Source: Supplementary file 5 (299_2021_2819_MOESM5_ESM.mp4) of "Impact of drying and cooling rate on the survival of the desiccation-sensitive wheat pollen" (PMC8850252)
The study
The authors dry mature wheat (Triticum aestivum) pollen slowly or quickly, cool and warm it at different rates, and test viability and the behaviour of water.

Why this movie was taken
It belongs to a set of six comparing fresh, partly dried (5 min dry-air flow) and fully dried (60 min air-dried) pollen of line TRI 3633, each cooled and warmed at 1 or 150 °C per min between about 20 or 0 °C and −40 °C. Text order points to fully dried pollen, probably slow programme; the supplement list instead calls video 5 partly dried, fast programme. Drying and rate are therefore not certain. Grains are dusted dry on glass in a cryo-stage. Single-panel, unstained transmitted-light view; no fluorescent marker. Red text gives phase and temperature; the first frame reads "cooling 3 9 °C" (sign or decimal point may be lost). Slow runs were recorded every 5 s, fast runs at 30 frames per s. No scale bar is visible in the frames supplied.

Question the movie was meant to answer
Do the grains or their surroundings change in appearance during cooling and warming, and if so, when?

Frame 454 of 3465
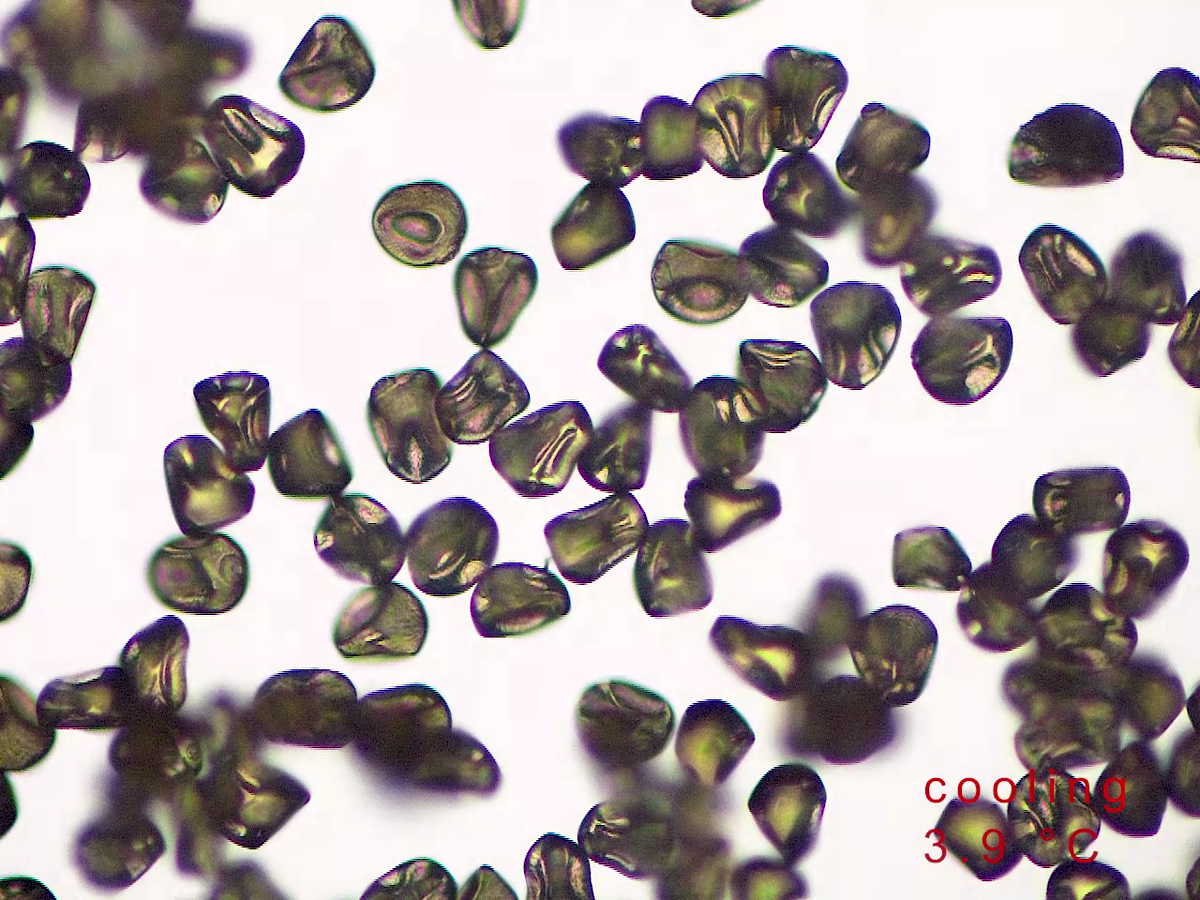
Each wheat pollen grain is a living male gametophyte: a starch-packed vegetative cell enclosing two sperm cells, inside a tough exine and an inner intine with a single pore. On a stigma it would rehydrate and push a pollen tube out through that pore. Wheat pollen is shed wet and short-lived; pollination must follow within about 30 to 40 min of shedding (PMC6987437). Drying still matters for cryostorage, because water that can freeze may form ice that ruptures membranes. The movie's title card names naturally dried pollen cooled and warmed at 1 °C per min, so this is the fully air-dried, slow run. It asks whether such grains still hold enough freezable water to change visibly on cooling to −40 °C and rewarming. Intracellular ice should scatter light and darken a grain, as it does in the companion run of fresh pollen; water held in a viscous or glassy cytoplasm could leave no visible sign.

The grains are already strongly dehydrated at the first legible label, 18 °C, and keep the same shape down to 3.9 °C. Nearly all have lost the spheroidal form of turgid pollen: the shrinking cell has drawn its wall into dimples, ridges and angular facets, some seen face-on as oval hollows. Their darkness cannot be ice at these temperatures; it is probably refraction and absorption by dense, starch-rich contents in air. Collapse confirms water loss, but neither its exact extent nor viability.

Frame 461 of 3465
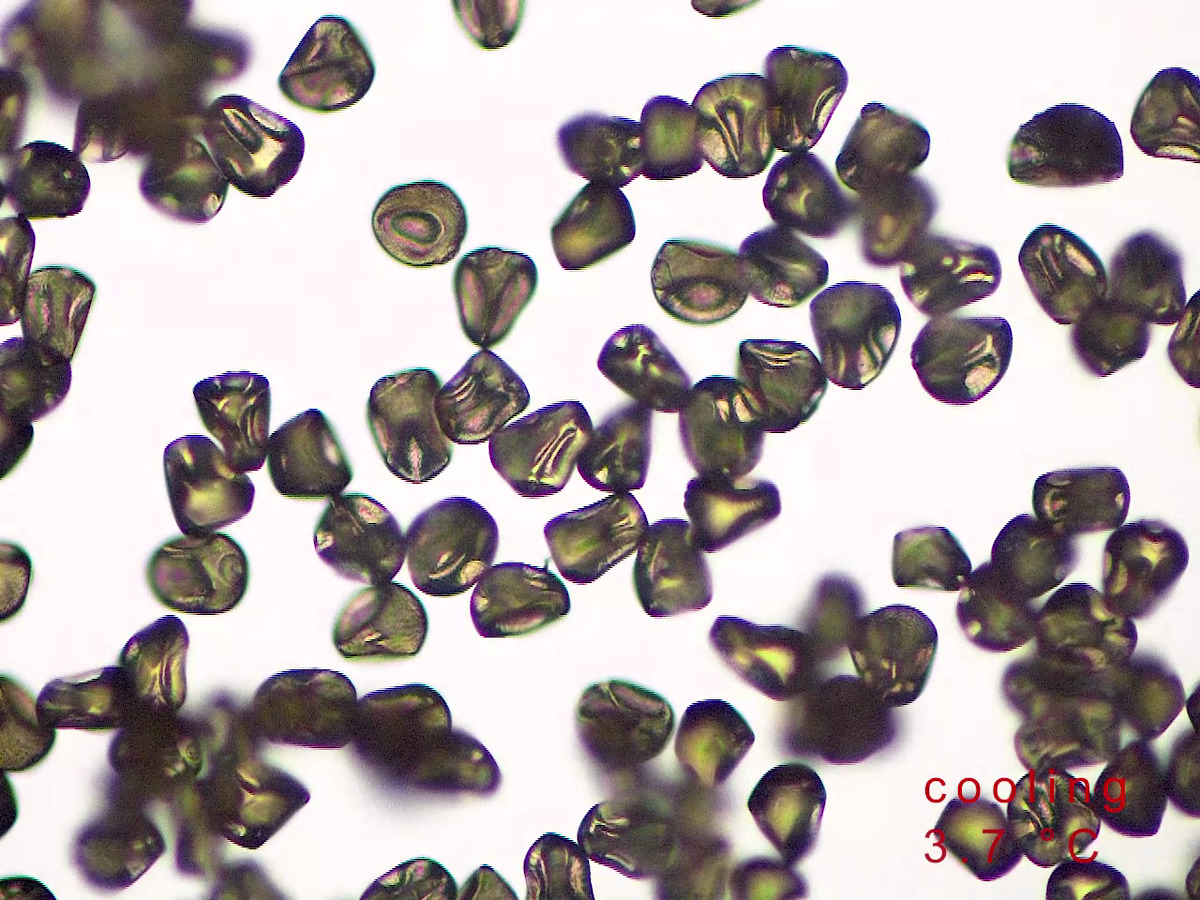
The grains do not visibly change over this interval: every fold, dimple and facet keeps its shape, and no grain darkens, swells or shrinks further. They cool only from 3.9 to 3.7 °C, about 12 s at 1 °C per min. The cytoplasm is still above the melting point of pure ice, and its concentrated sugars and other solutes should lower its own freezing point further.

The lack of ice here thus says nothing yet about how much freezable water the grains retain, and this stretch serves as a baseline for the real test below zero. The steady outlines also suggest that little water is leaving or entering the cells over this small step, although a slow exchange would be too small to see.

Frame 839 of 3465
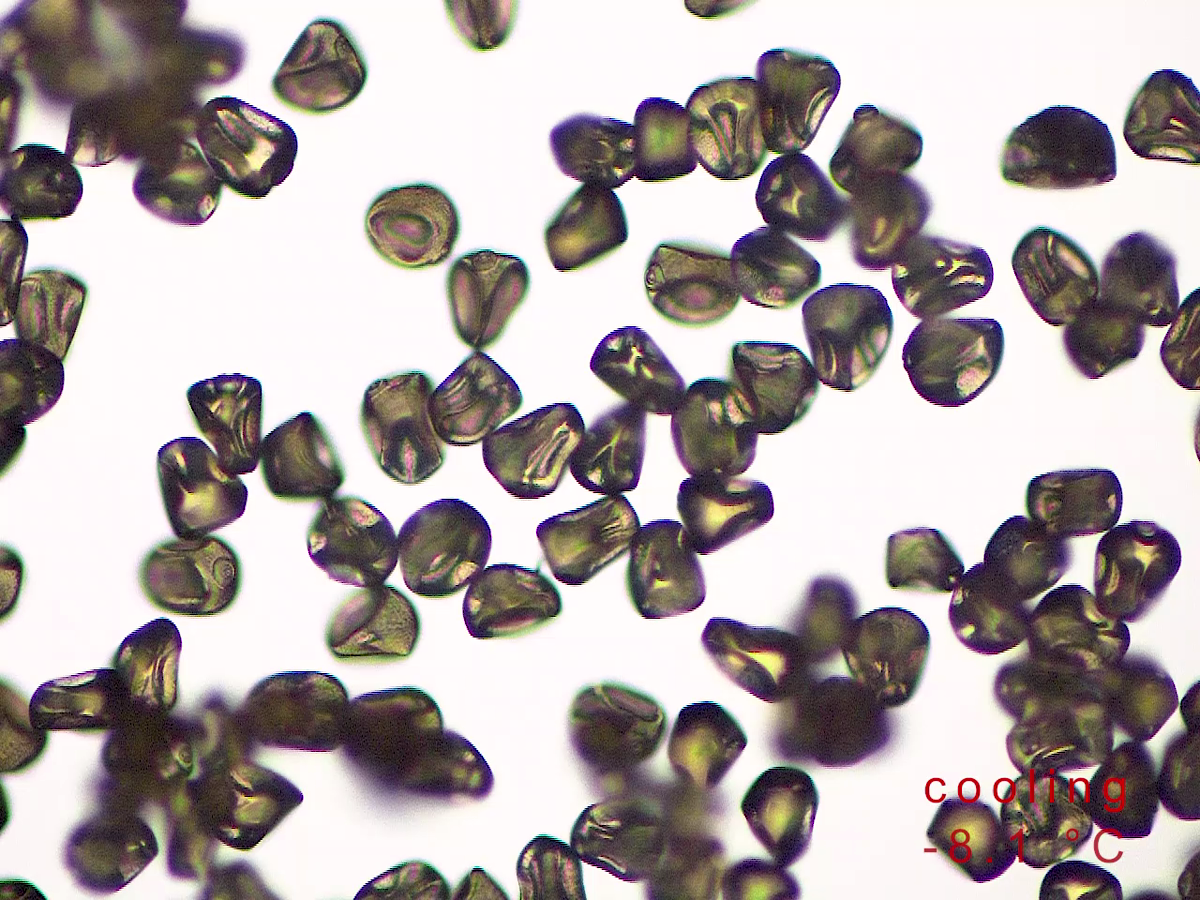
The grains pass 0 °C and reach −8.1 °C, about 12 min later, without visible freezing. None darkens or flashes, no front passes from one touching grain to the next, and the air gaps stay free of frost. The collapsed outlines stay nearly the same. The ridge highlights on several grains begin to alter while some edges sharpen and others blur, so a slow change of focus explains them better than ice; slight further drying cannot be excluded.

This is no proof that freezable water is gone. Solutes concentrated by drying lower the melting point, and water confined in tiny, separate cells can supercool well below it until a nucleus forms. Fresh, turgid grains cooled at the same rate in the companion run also stay clear at this temperature. The grains here lie dry in air, with no surrounding liquid whose ice could seed them through the pore. Strong dehydration and supercooling therefore both fit, and only colder temperatures can separate them.

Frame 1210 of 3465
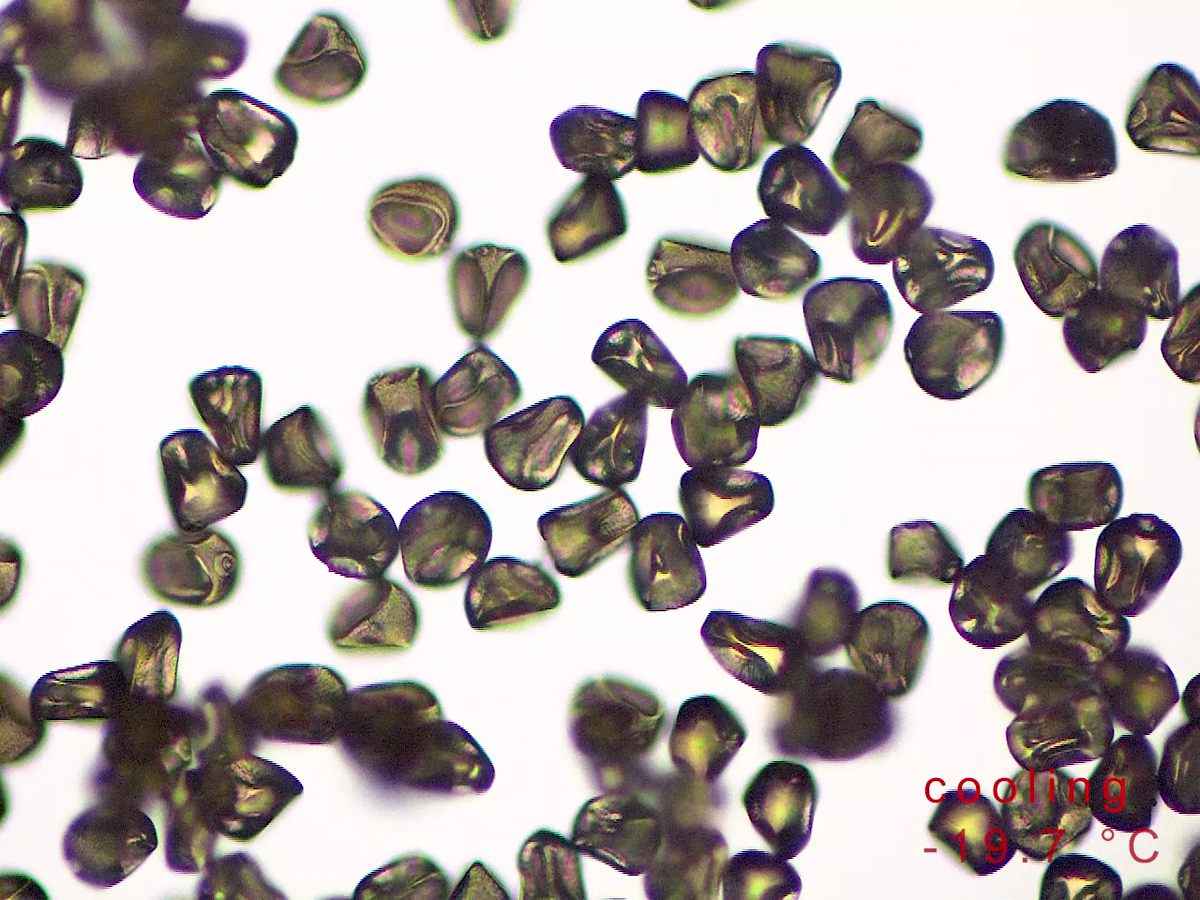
The pollen grains cool from −8.1 to −19.7 °C in about 12 min and still show no sign of freezing. No cell darkens abruptly and stays dark, no change spreads between touching neighbours, and no frost grows in the air gaps. The ridge patterns inside many grains look different by the end, but tall grains in the clumps sharpen as low-lying ones blur. Rising focus explains that better than ice, although a little further folding could be mixed in.

This does not yet separate dryness from supercooling. Each grain is a small, isolated compartment that must nucleate its own ice, and without a nucleus that can take deep cold: in the companion run at the same rate, fresh, turgid grains also stay unfrozen past −20 °C. Grains with little freezable water, the rest bound to starch, proteins and sugars in a viscous cytoplasm, would look just the same here. An unchanged look also says nothing about survival.

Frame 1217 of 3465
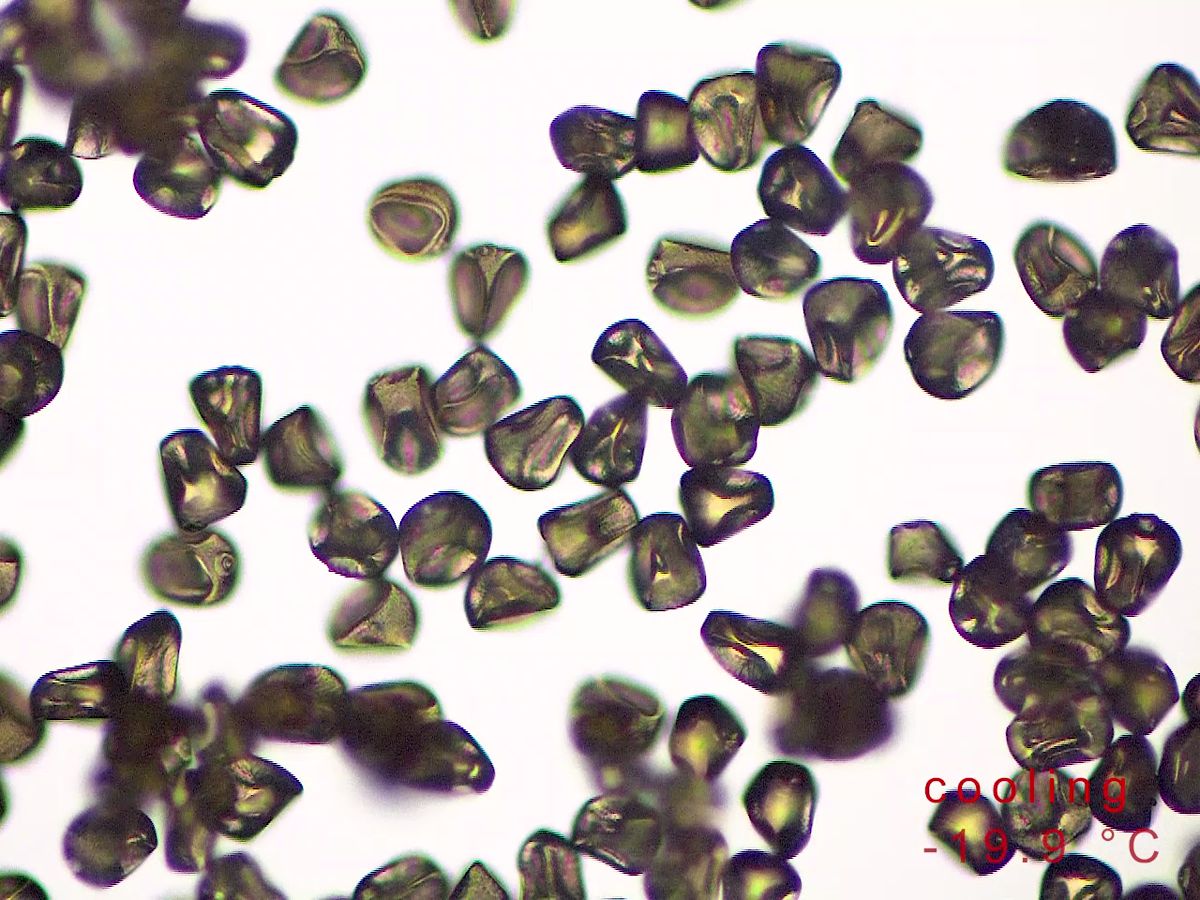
The pollen grains show no visible response as the label falls from −19.7 to −19.9 °C. Each cell keeps its folds, facets and internal brightness, including those in the clumps, where contact would give ice its best chance to pass between neighbours. No freezing event is caught here, and the collapsed walls show no swelling or further shrinkage.

A step of 0.2 °C adds little to the case for scarce freezable water, because it barely raises the chance that a supercooled grain nucleates. It does show that the cells' appearance is steady from moment to moment, so an abrupt, lasting darkening in even one grain should stand out at lower temperatures. The cytoplasm is probably growing more viscous as it cools, but this view cannot show that, nor whether any of it has become glassy.

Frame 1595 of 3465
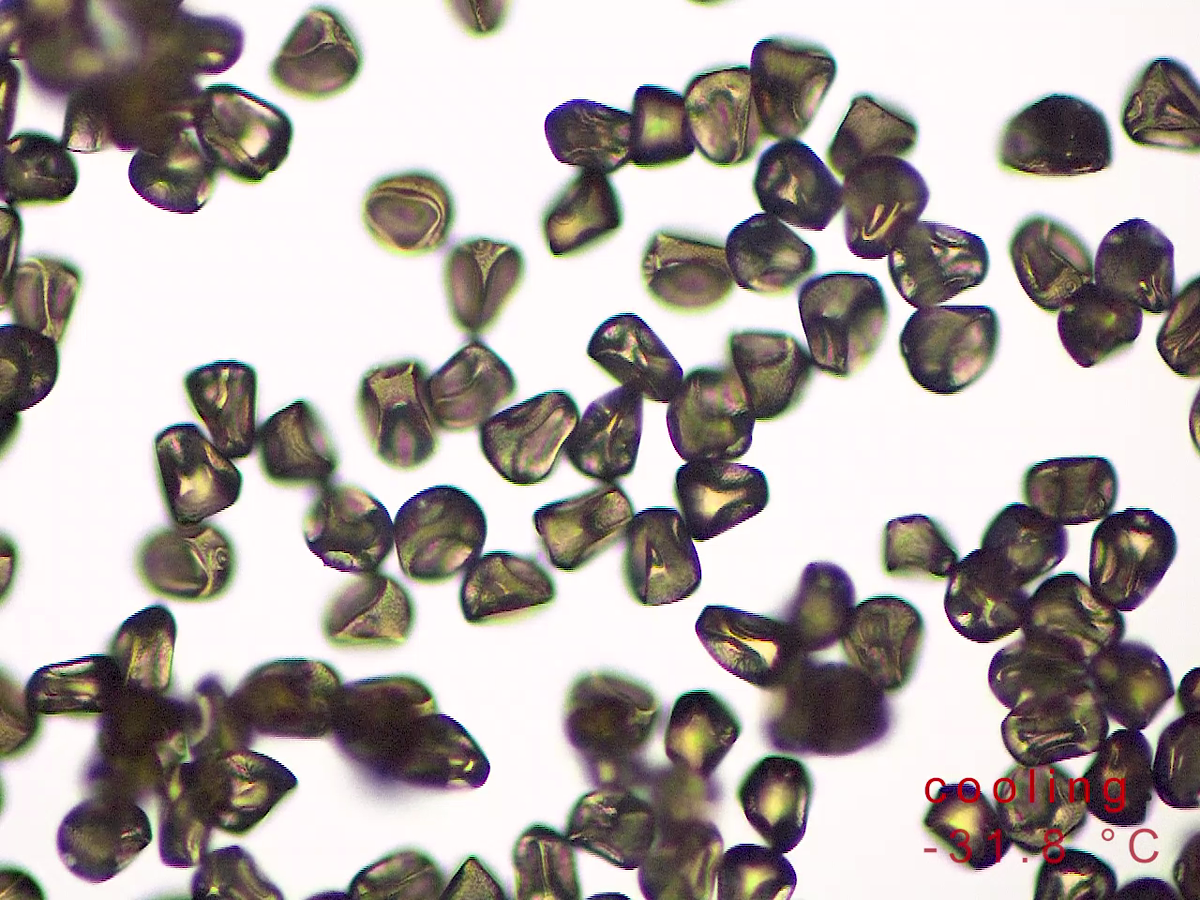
The pollen grains cool from −19.9 to −31.8 °C, about 12 min, without visible freezing. No cell darkens and stays dark, touching cells show no spreading change, and no frost appears around them. Their folded outlines hold, apart from blurring as focus drifts.

The lack of clear shrinkage also fits the absence of ice outside the cells. When ice forms outside other plant cells, it draws water out and shrinks them, but nothing seems to exert that pull here.

Supercooling is still not ruled out. In the companion slow runs, wet grains stay clear through almost all of this range and begin to darken only between about −31 and −35 °C, which suggests that few effective ice nuclei exist in wheat pollen lying dry in air. The dried grains have therefore only just reached the temperatures where freezable water would be expected to show itself. Any remaining water is probably held in a very viscous cytoplasm, but the next few degrees are the real test.

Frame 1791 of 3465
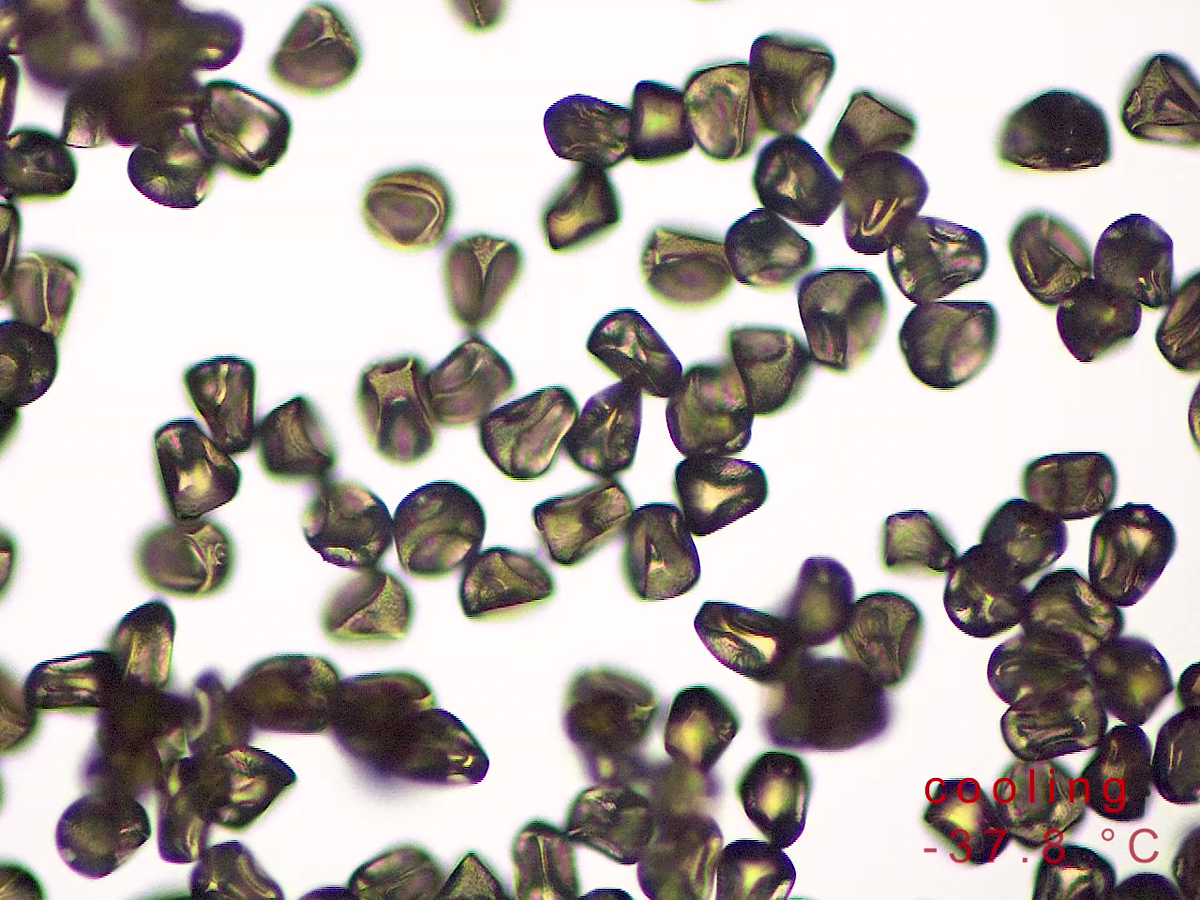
The pollen grains reach −37.8 °C, almost the bottom of the programme, still without a visible freezing event. No cell darkens and stays dark, the facets hold even where grains touch, and no frost forms between them. The whole field drifts slightly together, and the small changes in ridge highlights go with focus.

This is the decisive stretch of cooling. In the companion runs at the same rate, most fresh grains and several briefly dried ones darken one by one between about −31 and −35 °C, and small crystals then grow on some fresh grains. The air-dried grains cross the same range and stay clear. They have also passed the band, about −35 to −37 °C, where pure water droplets of 86 µm freeze without a foreign nucleus (PMC7926757). A large dilute water fraction surviving unfrozen in so many separate grains is therefore unlikely. The remaining water is probably bound or held in a cytoplasm so concentrated and viscous that crystals cannot readily nucleate or grow. Fine crystals could still escape this view, so warming remains a useful test.

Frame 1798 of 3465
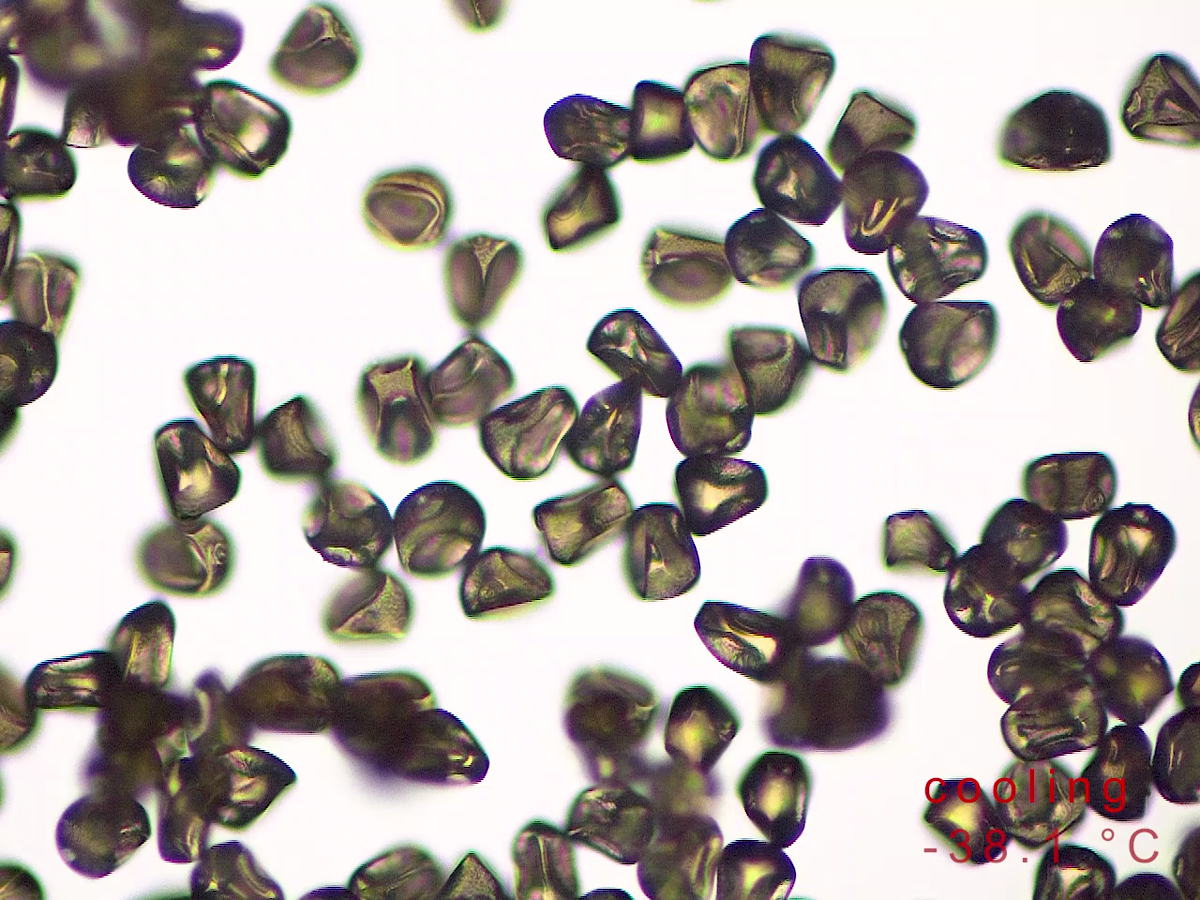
The pollen grains show no visible freezing response as they cool from −37.8 to −38.1 °C, a step of about 13 s. Each cell keeps its folds and internal brightness, including the separate grains and the touching chain in the centre of the field, and no cell darkens as its neighbours stay clear.

So small a step adds little. The grains are already colder than the range in which wetter wheat pollen visibly froze in the companion slow runs, and colder than that in which droplets of pure water of similar size freeze without a foreign nucleus. Any large dilute pool should have frozen before now. The continued clarity is consistent with water that is bound or held in a concentrated, viscous cytoplasm. It cannot show whether that cytoplasm is glassy, contains fine crystals, or still belongs to a living cell.

